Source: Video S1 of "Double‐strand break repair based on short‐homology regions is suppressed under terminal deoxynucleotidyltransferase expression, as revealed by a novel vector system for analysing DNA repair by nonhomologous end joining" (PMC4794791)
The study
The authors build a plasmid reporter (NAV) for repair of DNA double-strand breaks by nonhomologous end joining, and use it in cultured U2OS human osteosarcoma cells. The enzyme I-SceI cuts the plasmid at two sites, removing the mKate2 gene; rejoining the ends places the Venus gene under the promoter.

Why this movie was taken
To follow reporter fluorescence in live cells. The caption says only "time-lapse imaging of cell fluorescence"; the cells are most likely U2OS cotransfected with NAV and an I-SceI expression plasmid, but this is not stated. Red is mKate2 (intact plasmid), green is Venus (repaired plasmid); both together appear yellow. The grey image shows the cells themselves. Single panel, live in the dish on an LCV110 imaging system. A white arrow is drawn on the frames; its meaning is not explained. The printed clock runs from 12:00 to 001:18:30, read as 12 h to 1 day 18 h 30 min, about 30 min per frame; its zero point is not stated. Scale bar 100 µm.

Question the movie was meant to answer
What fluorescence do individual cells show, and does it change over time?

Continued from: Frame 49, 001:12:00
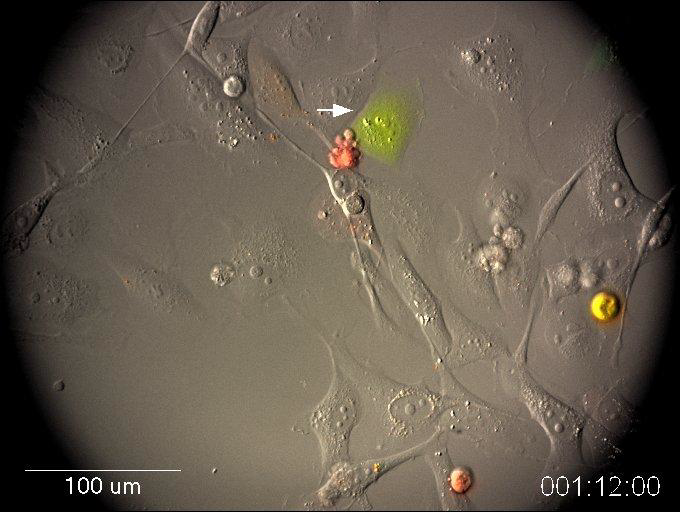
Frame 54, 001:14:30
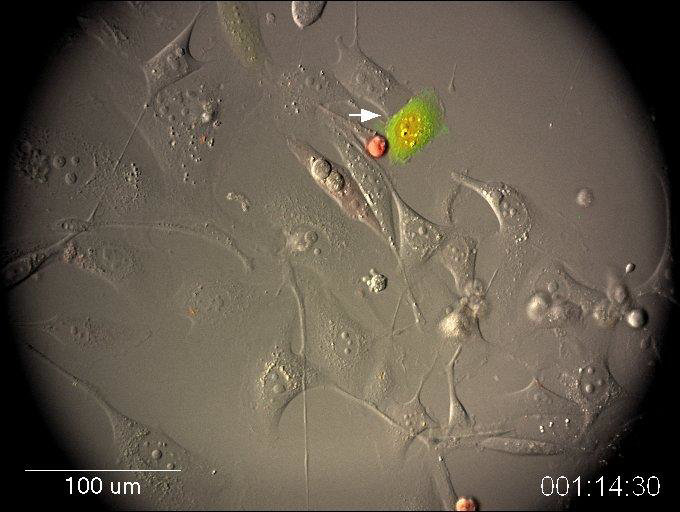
Rejoined plasmid is now probably being expressed in another cell: the faint spindle near the upper edge goes from a mKate2-weighted mix at 36:00 to about an even mix by 38:30, strengthening the earlier hint of repair. The marked cell remains strongly Venus-positive but contracts from 38:00, and mKate2 becomes apparent over its centre. Its thickened centre probably explains this: packing concentrates both proteins, but Venus is already near the top of the display range there, so only mKate2 can still look stronger.

The dead mixed-signal sphere loses both proteins by 36:30, about 5 h after it blebbed, leaving a granular remnant, as expected if its membrane ruptured. The newly blebbed mKate2 cell and the older corpse it carried lie as two spheres at 36:30: one stays bright, while the other, probably the older, overlies a neighbour as a granular patch at 37:00 and is gone by 37:30. That neighbour then shows a faint mKate2 tint and, by 38:30, two round inclusions, possibly engulfed corpses.

An unlabelled round pair at 37:00 gives way to spread cells, probably after division; another unlabelled cell is blebbing by 38:00.

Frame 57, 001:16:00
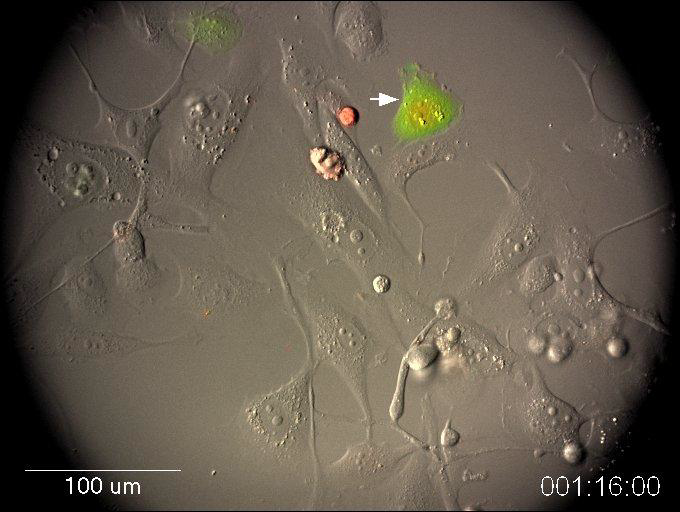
Rejoined plasmid now looks well established in two living cells. The marked cell keeps strong diffuse Venus as it changes from an oval to a pointed polygon, with mKate2 still most visible over its centre, where the cell body is thickest. As the cell spreads again this central mKate2 begins to weaken, which fits thickness better than a local store of protein. The cell at the upper edge shifts from a yellowish mix to clearly Venus-weighted by 40:00; compaction can brighten it but should not alter the balance.

The faint mKate2 spindle holding round inclusions stays elongated until 39:30, then collapses into blebs by 40:00, probably apoptosis; if it had engulfed corpses, it did not long survive them. The mKate2 sphere separates from the marked cell but still retains its protein, and the unlabelled blebbing cell becomes a smooth sphere by 39:00.

At the left, an unlabelled cell rounds at 39:30 and is two-lobed by 40:00, probably dividing. A faint Venus-like tint confined to granules over the nucleus of a nearby cell is too weak and too local to count as repair.

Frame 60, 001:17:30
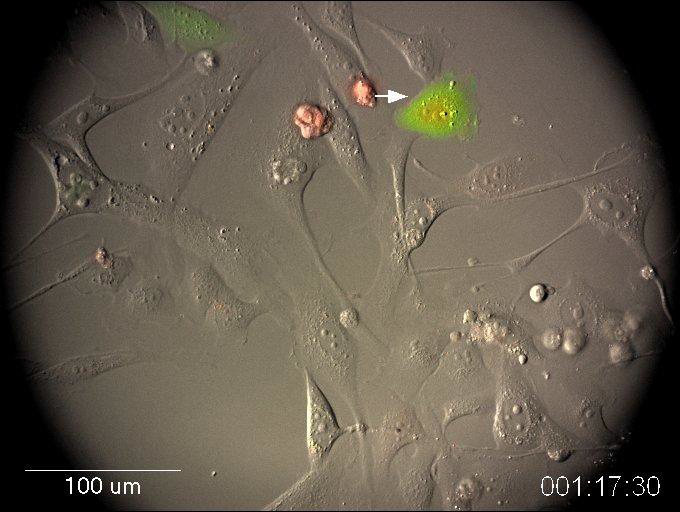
The two repaired cells keep making Venus, so expression from rejoined plasmid looks settled. The marked cell stays Venus-dominated through another round of spreading, with mKate2 still visible over its thick centre. The cell at the upper edge elongates while its signal moves further toward Venus. No further cell shows convincing diffuse Venus, and the faint tint at the left stays confined to granules. A spread cell beneath the marked one carries a trace of mKate2, barely above background, perhaps a very late onset.

The newly dead mKate2 cell draws in its blebs by 40:30 and becomes a lobed, rounded body, still carrying protein. The older mKate2 sphere changes from smooth to granular and irregular by 41:30, perhaps nearing rupture, although it has not lost its mKate2. An unlabelled round cell on the right blebs at 40:30, fragments and leaves a small smooth sphere.

An unlabelled cell at the left is round and cleft at 41:00, then replaced by spread cells by 41:30, probably a division. Another crawls inward from the right, stretching a long trailing process, so motility and cycling persist alongside death.

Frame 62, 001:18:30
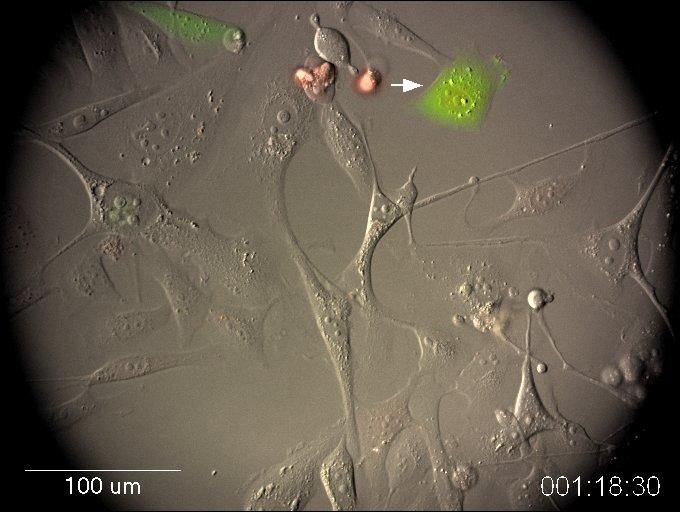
The marked cell ends the movie expressing much Venus from rejoined plasmid. Its diffuse Venus persists as it moves away from the dead cells, while mKate2 over its centre weakens by 42:30. The cell flattens and spreads at the same time and its total mKate2 falls little, so thinning explains most of this and clearance of old protein need not. The cell at the upper edge also elongates and becomes still more Venus-weighted.

Both dead mKate2 bodies still hold protein. The older one becomes more compact rather than emptying, so my suggestion that it was near rupture is not borne out.

Unlabelled cells remain active: one beside the corpses rounds up by 42:30 with thin tethers, possibly entering mitosis, and another near the lower edge contracts at 42:00 but re-elongates, so compaction alone need not mean death.

Individual cells therefore do change over time: the marked cell went from dark to mKate2, then mixed, then Venus-weighted, consistent with cutting and end joining, while other transfected cells died showing only mKate2.

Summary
Transfected cells, most likely U2OS, express mKate2 from intact NAV plasmid. If I-SceI removes that gene and end joining reseals the plasmid, the promoter drives Venus instead. Venus therefore reports repair late, after synthesis and maturation, while older mKate2 or uncut copies persist.

At 12 h a few cells contain mKate2, and others switch it on at different times. The marked cell is dark at first, faintly mKate2-positive by 16 h, gains a first weak Venus signal from about 23 h, is evidently mixed by 25:30-26:00, about evenly balanced at 34 h and Venus-weighted from 36 h to 42:30. Its Venus rises while its mKate2 does not measurably fall. A neighbour becomes Venus-positive from about 26:30 with little visible mKate2 and later migrates to the field edge. A cell at the right edge is already mixed when it comes into view at 26:00, and blebs at 31:30. A faint mKate2 spindle shifts from 34 h and is Venus-weighted at the upper edge by 40:00.

Many transfected cells instead die, probably by apoptosis: they bleb, swell into spheres and often lose their protein abruptly. Death also takes unlabelled cells, while other unlabelled cells keep dividing.

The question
Individual cells show mKate2 alone, both proteins, mainly Venus or neither, and some change over time. The movie answers this clearly for the marked cell: dark at 12:00, mKate2 only at 20:30, mixed at 26:00, balanced near 34:00 and Venus-weighted at 42:30, with about 7 h between first visible mKate2 and first Venus. It changes shape repeatedly, and nearby mKate2 cells do not shift with it, so packing or imaging is an unlikely cause. For the population the answer is partial, because few cells switch, many die and some leave view. The sequence fits cutting and end joining, but without a no-I-SceI or end-joining-deficient control the movie does not prove the mechanism or time the repair itself.

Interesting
1. Cells reach Venus by different routes: the marked cell accumulates mKate2 for hours first, its neighbour hardly any. Plasmid dose or early I-SceI may decide this. Moderately sure of the difference, unsure of the cause. Test: tag I-SceI, track many cells and vary the plasmid ratio.

2. Dead cells hold their protein for very different times before losing it abruptly. Counted from first blebbing, this takes about 3.5 h in two mKate2 cells, 5 h in the mixed-signal cell, and 7.5 and 8.5 h in two other mKate2 cells. Membrane rupture after apoptosis may not run on a fixed timer; in other cells it is executed by NINJ1 (PMC9754625). Fairly sure of the variation, less of the mechanism. Test: image a caspase reporter with a membrane-impermeant DNA dye, with and without NINJ1.

3. The marked cell turns toward Venus by adding Venus, not by losing mKate2, which holds roughly level from about 29 h to the end. mKate2 may be long-lived, or uncut plasmid copies may keep supplying it. Moderate confidence, because the composite display limits measurement and Venus nears its upper limit late on. Test: raw-channel imaging with a translation block to measure mKate2 decay, and PCR for intact and rejoined plasmid.

